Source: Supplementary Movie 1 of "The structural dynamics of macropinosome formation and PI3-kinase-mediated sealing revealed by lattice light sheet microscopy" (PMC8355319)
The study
The authors use lattice light sheet microscopy to film living mouse macrophages in 3D and study macropinocytosis (uptake of extracellular fluid into large vesicles, macropinosomes, made from plasma membrane ruffles) and its relation to PI3-kinase (PI3K) activity.

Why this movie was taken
It is part of the basic description, showing one cell in different renderings. The cell is a fetal liver macrophage; no drug or added stimulus is mentioned for this movie. It expresses Mem-mNG (mNeonGreen targeted to the plasma membrane; also labels vesicles derived from it) and AktPH-mSc (mScarlet-I probe binding PIP3 and PI(3,4)P2, used to report PI3K activity). Four panels show the same cell, left to right: opaque light-blue isosurface, apparently of Mem-mNG (outer surface only, interior hidden); Mem-mNG intensity (green); AktPH-mSc intensity (magenta); both overlaid. Intensity panels show the brightest signal along the line of sight, so depths overlap. About 7 s per frame; printed clock (min:s) runs 00:00 to 11:40. Each boxed region is 68 x 72 x 25 µm; no scale bar.

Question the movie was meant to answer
How does the cell's membrane change shape over time, what happens to internal vesicles, and where and when does the AktPH signal change relative to the membrane?

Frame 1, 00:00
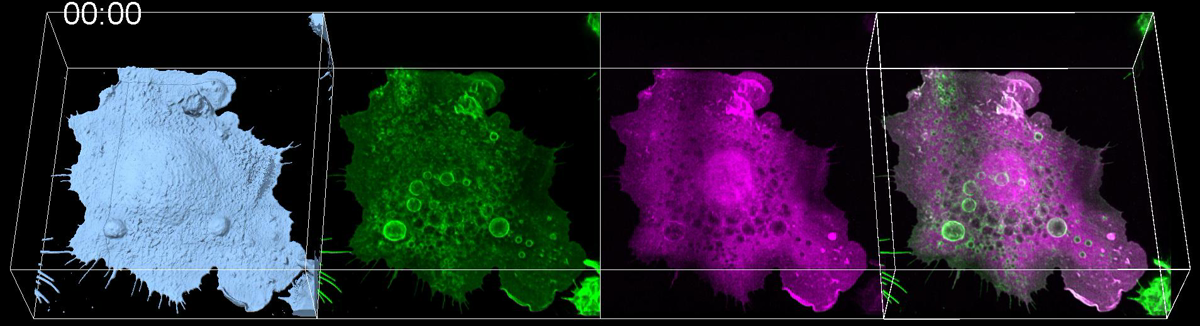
This fetal liver macrophage is a professional fluid drinker: macrophages push up actin-driven ruffles, some of which close around medium and pinch off as macropinosomes, which then move inward, fuse, shrink or mature. PI3K makes PIP3 in the ruffle membrane, and phosphatases convert this to PI(3,4)P2 and beyond. AktPH-mSc moves from cytosol to membrane where either lipid accumulates, while Mem-mNG follows the membrane itself, so the pair can show when PI3K signalling starts and ends relative to ruffling, closure and vesicle maturation.

At the start the cell is well spread and already active. Two broad lobes protrude from opposite ends of one flank, and AktPH is enriched in both: along the rim of one, and in the folded dorsal ruffles beside the other, where the surface stands up in a cup-like mound. Thin fibres fringe much of the remaining margin. Large Mem-mNG-ringed vesicles lie around the cell centre, the two biggest pushing the surface into domes. They appear as dark holes in cytosolic AktPH without bright rims, so they are probably older macropinosomes past their PI3K phase. A few small AktPH-bright spots near the other lobe may be newer ones. The bright AktPH centre probably reflects the thick cell body and nucleus, not local signalling.

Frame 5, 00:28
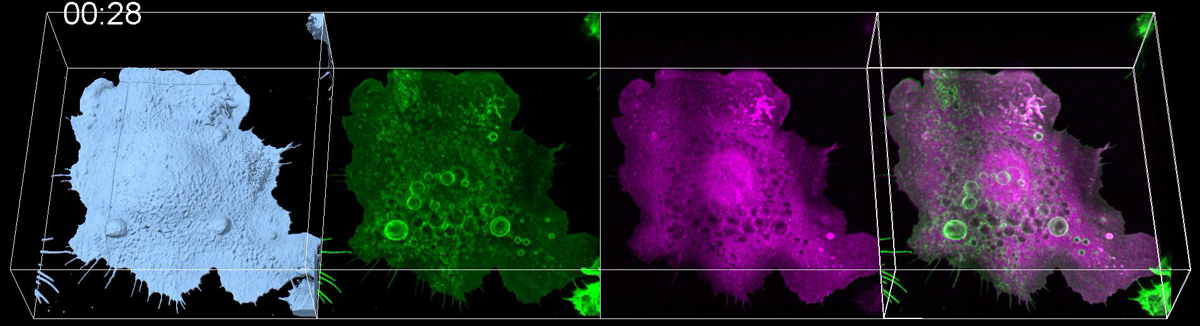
The macrophage is remodelling its ruffles within seconds, dismantling one while building another close by. The cup-like mound sinks over the first 14 s into scattered short ridges, then taller folds rise nearer the lobe's margin. AktPH stays enriched in this patch but shifts outward with the folds, so PI3K signalling probably follows the renewed ruffling. No large new vesicle appears beneath the collapsed mound, so it probably folded back without sealing, though a small macropinosome could be missed.

Flat protrusion continues too: the notch beside this lobe fills into a continuous lamella, and a rounded lobe grows from the opposite corner without a comparable AktPH-rich rim. At the far lobe, the AktPH and Mem-mNG rim fades over about 20 s while the lamella stays spread. The paired fading suggests a folded edge flattened out, with some lipid turnover possible.

The large central vesicles barely change, as expected of older macropinosomes; a compact AktPH-bright spot persists near the far lobe.

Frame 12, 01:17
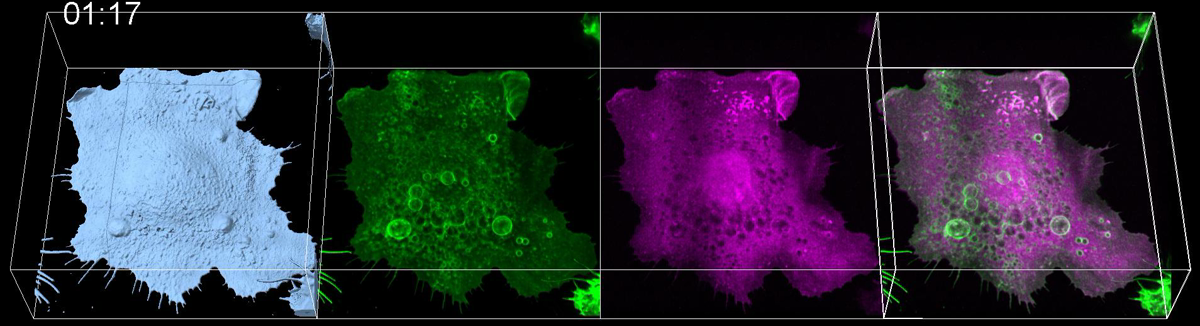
The macrophage now lifts the front of its active lobe into one broad ruffle. The short dorsal ridges flatten by about 00:42 while the lobe keeps spreading; by 00:56 its corner has risen and appears to curl back over the cell. AktPH is already strong across this sheet while Mem-mNG is only modestly brighter, so PI3K lipids probably accumulate there beyond what stacked membrane alone would give. Mem-mNG then sharpens into bright creases by 01:17, probably as actin folds the sheet. No sealed macropinosome is visible there yet.

Behind the ruffle, AktPH-bright spots multiply, many with matching Mem-mNG. Some probably mark the fine ridges reappearing on the surface; others may be small new vesicles.

Near the far lobe, the compact AktPH spot fades over tens of seconds while a small Mem-mNG ring remains at its position. This supports a young macropinosome losing its PI3K lipids without losing its membrane. The large, AktPH-negative vesicles persist.

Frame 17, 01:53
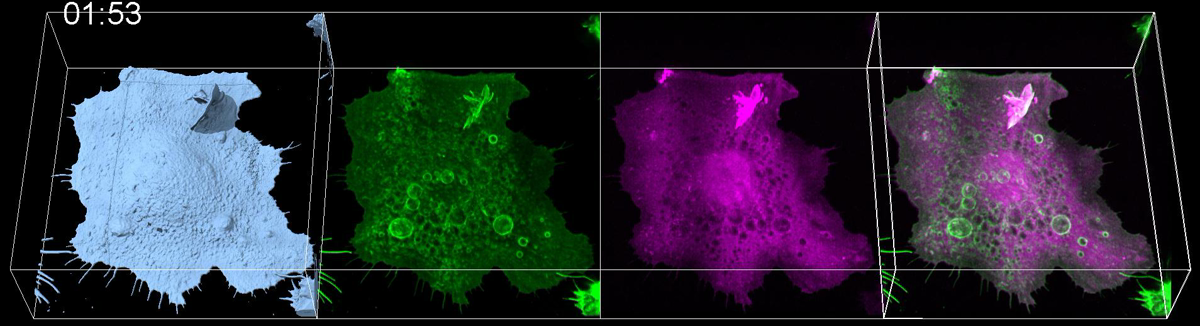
The macrophage abandons its marginal ruffle and raises a larger one from the dorsal surface just behind it. The fine ridges there thicken by 01:24; by 01:32 a curved sheet stands up from the cluster, then widens and grows taller through 01:53. Meanwhile the folded corner flattens and loses most of its AktPH and Mem-mNG signal by 01:53, without leaving an obvious vesicle.

AktPH was already high in the patch before the sheet emerged and is now intense throughout it. PI3K lipids probably support the actin assembly that pushes it up, though its edge-on stacked membrane also boosts both signals. Most scattered AktPH spots nearby disappear as the sheet grows, so many were probably surface ridges rather than new vesicles. The sheet remains open, so no macropinosome has visibly formed from it.

Across the cell from the active lobe, the lobe at the opposite corner briefly folds its edge up and settles, while a small AktPH-rich patch brightens on the margin beside it. Near the far lobe, two small touching AktPH-negative vesicles become one larger round vesicle between 01:32 and 01:39, as expected when older macropinosomes fuse. The largest AktPH-negative vesicles persist.

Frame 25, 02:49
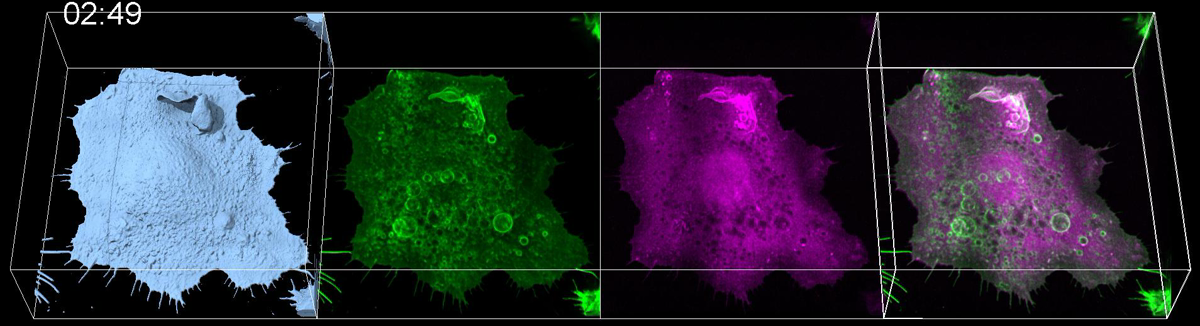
The macrophage folds its tall dorsal sheet over, as in a closing macropinocytic cup, while extending a second sheet alongside. The first sheet stays upright to about 02:14; its rim then curls toward the cell centre and within roughly 15 s rolls into a rounded, compact mound. From 02:28 the second sheet lengthens from the mound's inner end and is still open at 02:49.

AktPH remains strong in both, so PI3K lipids outlast the upright phase. Within the mound, Mem-mNG changes from edge-on streaks to a mesh of curved outlines. These could enclose trapped medium, but crumpled folds would look similar, so sealing is not yet shown. The adjoining lamella meanwhile pulls in its corner, leaving a spike.

Near the opposite corner of the cell, the small AktPH-rich patch on the margin sends out a thin AktPH line by 02:21, with little matching Mem-mNG, which is gone by 02:49 without an obvious vesicle. The surface dome over one of the two largest AktPH-negative vesicles flattens by about 02:28, but its outline stays about as wide while becoming brighter on one side. It is therefore probably sinking away from the surface rather than shrinking; the other persists.

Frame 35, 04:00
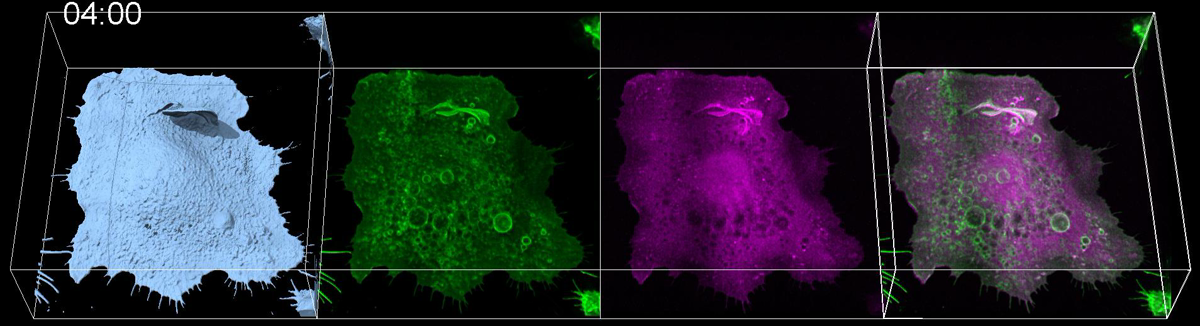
The macrophage resolves its folded ruffle while building the second sheet into its broadest dorsal ruffle so far. The mound sinks over about 35 s and is gone from the surface by 03:25, but a few small outlines positive for both AktPH and Mem-mNG persist beneath it, with one ring distinct at 04:00. These are the best candidates yet for new macropinosomes still carrying PI3K lipids, though sealing itself is not resolved.

The second sheet meanwhile widens across the mound's former site, rises, and by 03:46 has a curved, doubled rim. By 04:00 its main part leans toward the cell centre, still open, as in early cup folding. AktPH stays strong throughout it, so PI3K signalling probably continues as actin reshapes the sheet. In front, the retracted corner spreads again into a rounded lamella without comparable AktPH enrichment.

The large AktPH-negative vesicle that stopped doming the surface remains a round ring and moves inward. A bright clump of Mem-mNG stays behind on its outer side until about 03:40, then breaks into small pieces. The vesicle may be shedding membrane as it matures and leaves the surface, although neighbouring vesicles overlapping it could look similar.

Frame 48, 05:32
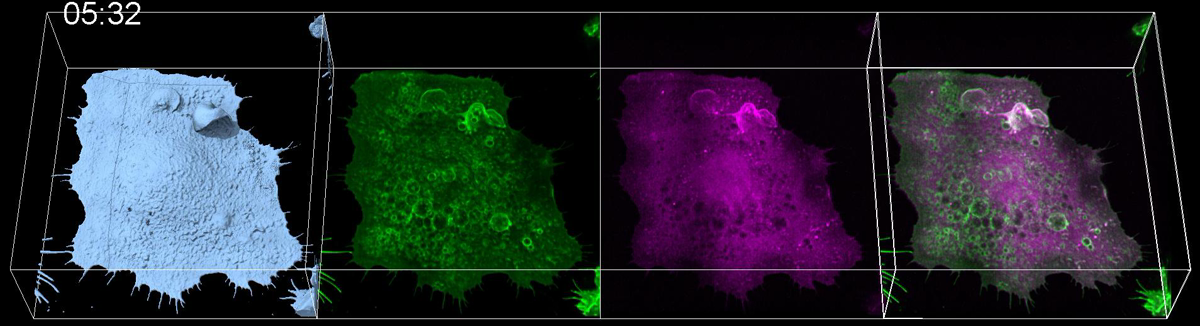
The macrophage splits its broad dorsal ruffle into an open cup and a low, spreading dome. The sheet stays upright to about 04:14, then by 04:29 bows out toward the margin as a wide, open cup whose looped rim carries strong AktPH. By 05:04 its inner half has sunk into low folds while the outer half narrows into a deeper pocket.

From those folds a smooth dome appears by 05:18 and is still spreading at 05:32, over a curved Mem-mNG outline that widens with it. It could be a newly sealed macropinosome, but a closed vesicle should not keep spreading, and a lip runs along one side, so a shallow fold spreading over the surface is at least as likely. AktPH outlines it only faintly but remains intense on the neighbouring open cup, so PI3K lipids probably still support that cup while low on the dome; less stacked membrane could contribute to the difference.

Beside the small vesicles left by the earlier mound, AktPH flares into a compact, branching cluster from about 04:29, peaks near 05:00 and has largely faded by 05:32, with little matching Mem-mNG. The clearest Mem-mNG ring next to it stays AktPH-negative. PI3K lipids were therefore probably made for about a minute on small vesicles, tubules or folds after the ruffle above had sunk. The older AktPH-negative vesicles remain near the cell centre.

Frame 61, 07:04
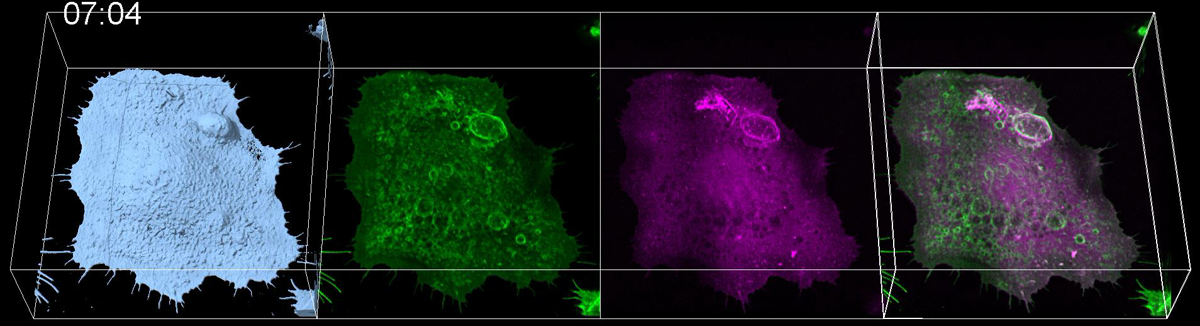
The macrophage closes its remaining cup, giving the clearest macropinosome so far. The cup's mouth narrows from 05:46 to a slit at 06:22, and by 06:29 it is a smooth, closed dome over a large Mem-mNG ring. The dome persists while slowly lowering through 07:04, as expected if fluid is trapped inside, although a small pore cannot be excluded. AktPH outlines the whole ring and is brightest at about 06:36, just after apparent closure. It is already falling by 07:04 while Mem-mNG is unchanged, so PI3K lipids outlast closure here but start to decline within half a minute.

The neighbouring dome flattens by 05:46, and its large outline stretches and fades by about 06:22. It more likely spread out or collapsed than formed a stable macropinosome.

Near that site, AktPH gathers into a streak by 06:36, then an intense cluster of spots and thin parallel lines by 07:04, while only low ridges rise and Mem-mNG brightens less. PI3K lipids are therefore accumulating well beyond what stacked membrane would give. They could mark a ruffle about to rise, or small folds and vesicles already closing. A small AktPH-rich patch also appears near the far lobe, and the older AktPH-negative vesicles persist.

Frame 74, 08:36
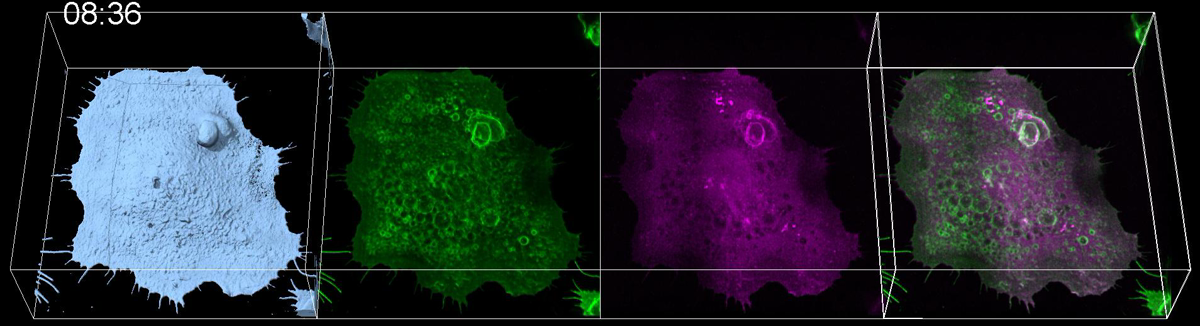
The macrophage builds another macropinocytic cup against the dome that closed earlier, and finishes it quickly. A low ridge rises at the dome's inner edge by 07:18 and grows into a thin curved sheet by 07:47. The sheet curls over by 08:08 and, within about 15 s, has rounded into a smooth bulge that still stands at 08:36. A compact ring positive for Mem-mNG and AktPH now lies there, so this cup has probably sealed, though a small pore could remain. On the older dome's outer arc, AktPH falls much further than Mem-mNG by 07:47, consistent with PI3K lipids being lost within about 80 s of apparent closure. By 08:36 one or two tiny vesicles on that arc brighten in AktPH without more Mem-mNG, so lipid production can start afresh on small vesicles.

The intense AktPH cluster near the lobe breaks up by 08:08 without raising a large ruffle. It leaves a group of small Mem-mNG rings, some still AktPH-positive, that are probably small macropinosomes made at low ridges.

At the far lobe, AktPH appears at the margin by 07:18, and by 07:32 a broad flat lamella spreading there is enriched in AktPH but not Mem-mNG; the enrichment fades as the lamella settles. PI3K lipids can thus accompany flat protrusion as well as ruffling. The central AktPH-negative vesicles persist.

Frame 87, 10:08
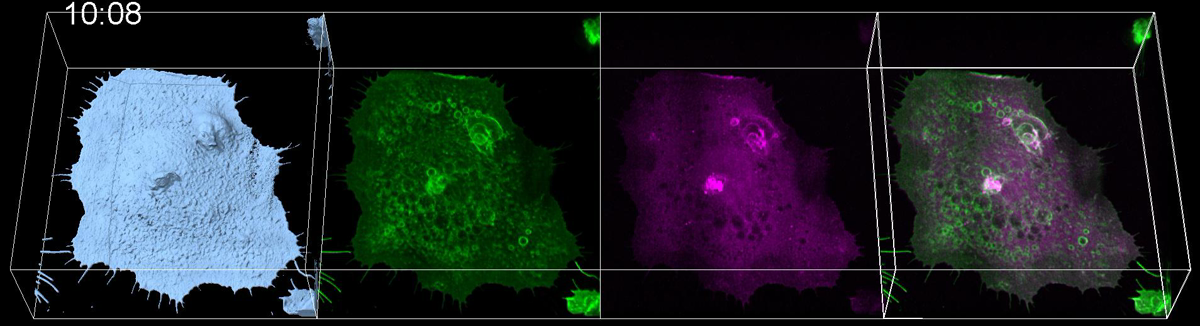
The macrophage starts a new dorsal ruffle near the cell centre, away from its busy lobe. A small surface pit is there at 08:36, and AktPH gathers around it from 08:43 into a bright cluster by 09:05, when the surface shows only a small curled ridge. The ridge loops by 09:26, stands up by 09:40 and widens into a folded, still open sheet by 10:08. AktPH stays intense at one end of the sheet's base but is modest along its extending edge, so PI3K lipids are probably concentrated where the ruffle started.

The bulge that rounded up earlier grows a new lip at its base from 08:51, which crumples into folds by 10:08. Beneath it, the bulge's Mem-mNG ring stays closed and rounds up while losing AktPH over much of its outline, so the cup very probably sealed. The strong AktPH beside it belongs to the new lip, where another small ring is appearing.

Small vesicles nearby show brief AktPH waves. On the older dome's rim, one peaks near 08:57 and is gone by about 09:32 while Mem-mNG stays nearly level; a neighbouring vesicle, already a Mem-mNG ring, lights up from 09:46 and is bright at 10:08. Most other small spots fade while their Mem-mNG rings persist, and two touching rings begin to merge at 10:08. The lobe's edge extends, folds up with AktPH by 09:26, then settles without an obvious vesicle.

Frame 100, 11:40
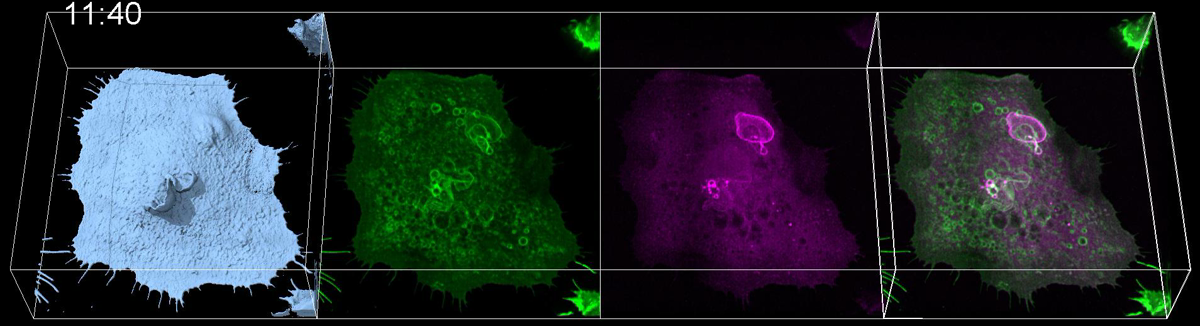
The macrophage switches strong PI3K signalling back on around the large vesicle near its active lobe, the one that apparently closed at about 06:29. Its AktPH outline is patchy at 10:08, becomes more continuous by 10:51, is intense by 11:12 and stays so through 11:40. Relative to cytosol the signal nearly doubles within 40 s while Mem-mNG stays flat, so lipids are rising, not membrane stacking. The vesicle had lost most of its AktPH minutes before, and its dome shows no new opening. A second, post-closure wave is therefore likelier than late sealing, although a hidden pore cannot be excluded. The smaller vesicle from the 08:20 cup, lying over it, does not light up, so each vesicle seems to be switched on separately. In M-CSF-stimulated macrophages, PIP3 peaks in open cups and PI(3,4)P2 during closure (PMC4310286); this wave comes over four minutes later, and AktPH cannot say which lipid it is.

One small neighbour finishes its briefer wave by about 10:45. AktPH-rich bulges at the large vesicle's end merge into its outline by 11:40, probably by fusion, and small AktPH-negative rings near the lobe fuse too. Two small rings persist where the lip at the bulge's base had folded, probably new macropinosomes.

The central ruffle grows into a tall sheet by 10:51, then curls into two cups that draw inward but remain open at 11:40. Its AktPH cluster stays bright at the base and resolves into small rings, probably macropinosomes formed there, while most of the sheet carries only modest AktPH.

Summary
Macrophages drink by raising actin-driven ruffles, some of which close into macropinosomes, while PI3K lipids mark and probably support this remodelling. This macrophage kept one dorsal region active for most of the movie. A mound collapsed by 00:14, apparently without sealing. A tall sheet rose from 01:32, then folded into a mound by about 02:40, leaving small AktPH-positive outlines. A second, broader sheet became a wide open cup by 04:29 and split. One half spread as a low dome at 05:32 and vanished; the other closed, as far as can be seen, by 06:29 over a large Mem-mNG ring. A further cup rounded up by about 08:20, and its ring lasted to the end, so it probably sealed too. Low ridges near the lobe left a group of small vesicles after 07:04. From 08:43 a separate ruffle grew near the cell centre and was still open at 11:40. AktPH surged around the large 06:29 vesicle by 11:12. Many ruffles left no obvious vesicle.

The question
The movie answers most of it. Membrane shape is clear: sheets rise, curl and either close or collapse within tens of seconds to a few minutes (01:32–02:49, 04:00–06:29, 09:26–11:40). AktPH accompanies ruffling and the open cup, peaks on the large vesicle just after closure (06:36), and is mostly lost by 07:47 while much of the membrane remains. It then returns: briefly on small vesicles (08:57, 10:08–10:30) and strongly on the large one (11:12), with Mem-mNG nearly level. The probe's cytosolic signal halves during the movie, probably by bleaching, so these rises are not a drift in brightness. Small AktPH-negative vesicles merge (01:39, 10:08), probably by fusion. Older vesicles lack AktPH rims. The two that domed the surface at 00:00 no longer do by 08:36; they kept their width as their domes lowered, so sinking is likelier than shrinkage. Small pores remain unresolved. Most flat lamellae spread without AktPH enrichment, but one at the far lobe was enriched at about 07:32.

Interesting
First, AktPH surged on the large vesicle more than four minutes after apparent closure, and small closed-looking vesicles showed similar waves lasting about a minute. I think PI3K signalling can restart on sealed macropinosomes, vesicle by vesicle. The rise is certain; sealing is likely but not proven. A membrane-impermeant dye added just beforehand would test whether the vesicle is open; separate PIP3 and PI(3,4)P2 probes would identify the lipid.

Second, AktPH can lead the ruffle, as in the corner sheet (00:42–00:56), but intense clusters need not raise one. The 07:04 cluster and the central one (from 08:43) both resolved into small rings, so some clusters may mark small macropinosomes forming at low ridges or a ruffle's base. I am moderately sure; an actin probe imaged with AktPH, plus a fluid dye, would separate the two.

Third, new ruffles repeatedly arose beside earlier ones (01:32, 02:28, 07:18). Leftover lipids or actin regulators may favour re-use of a site, although the central ruffle shows this is not obligatory. I am tentative with one cell; mapping ruffle sites across many cells against a random model, with and without PI3K inhibition, would test it.

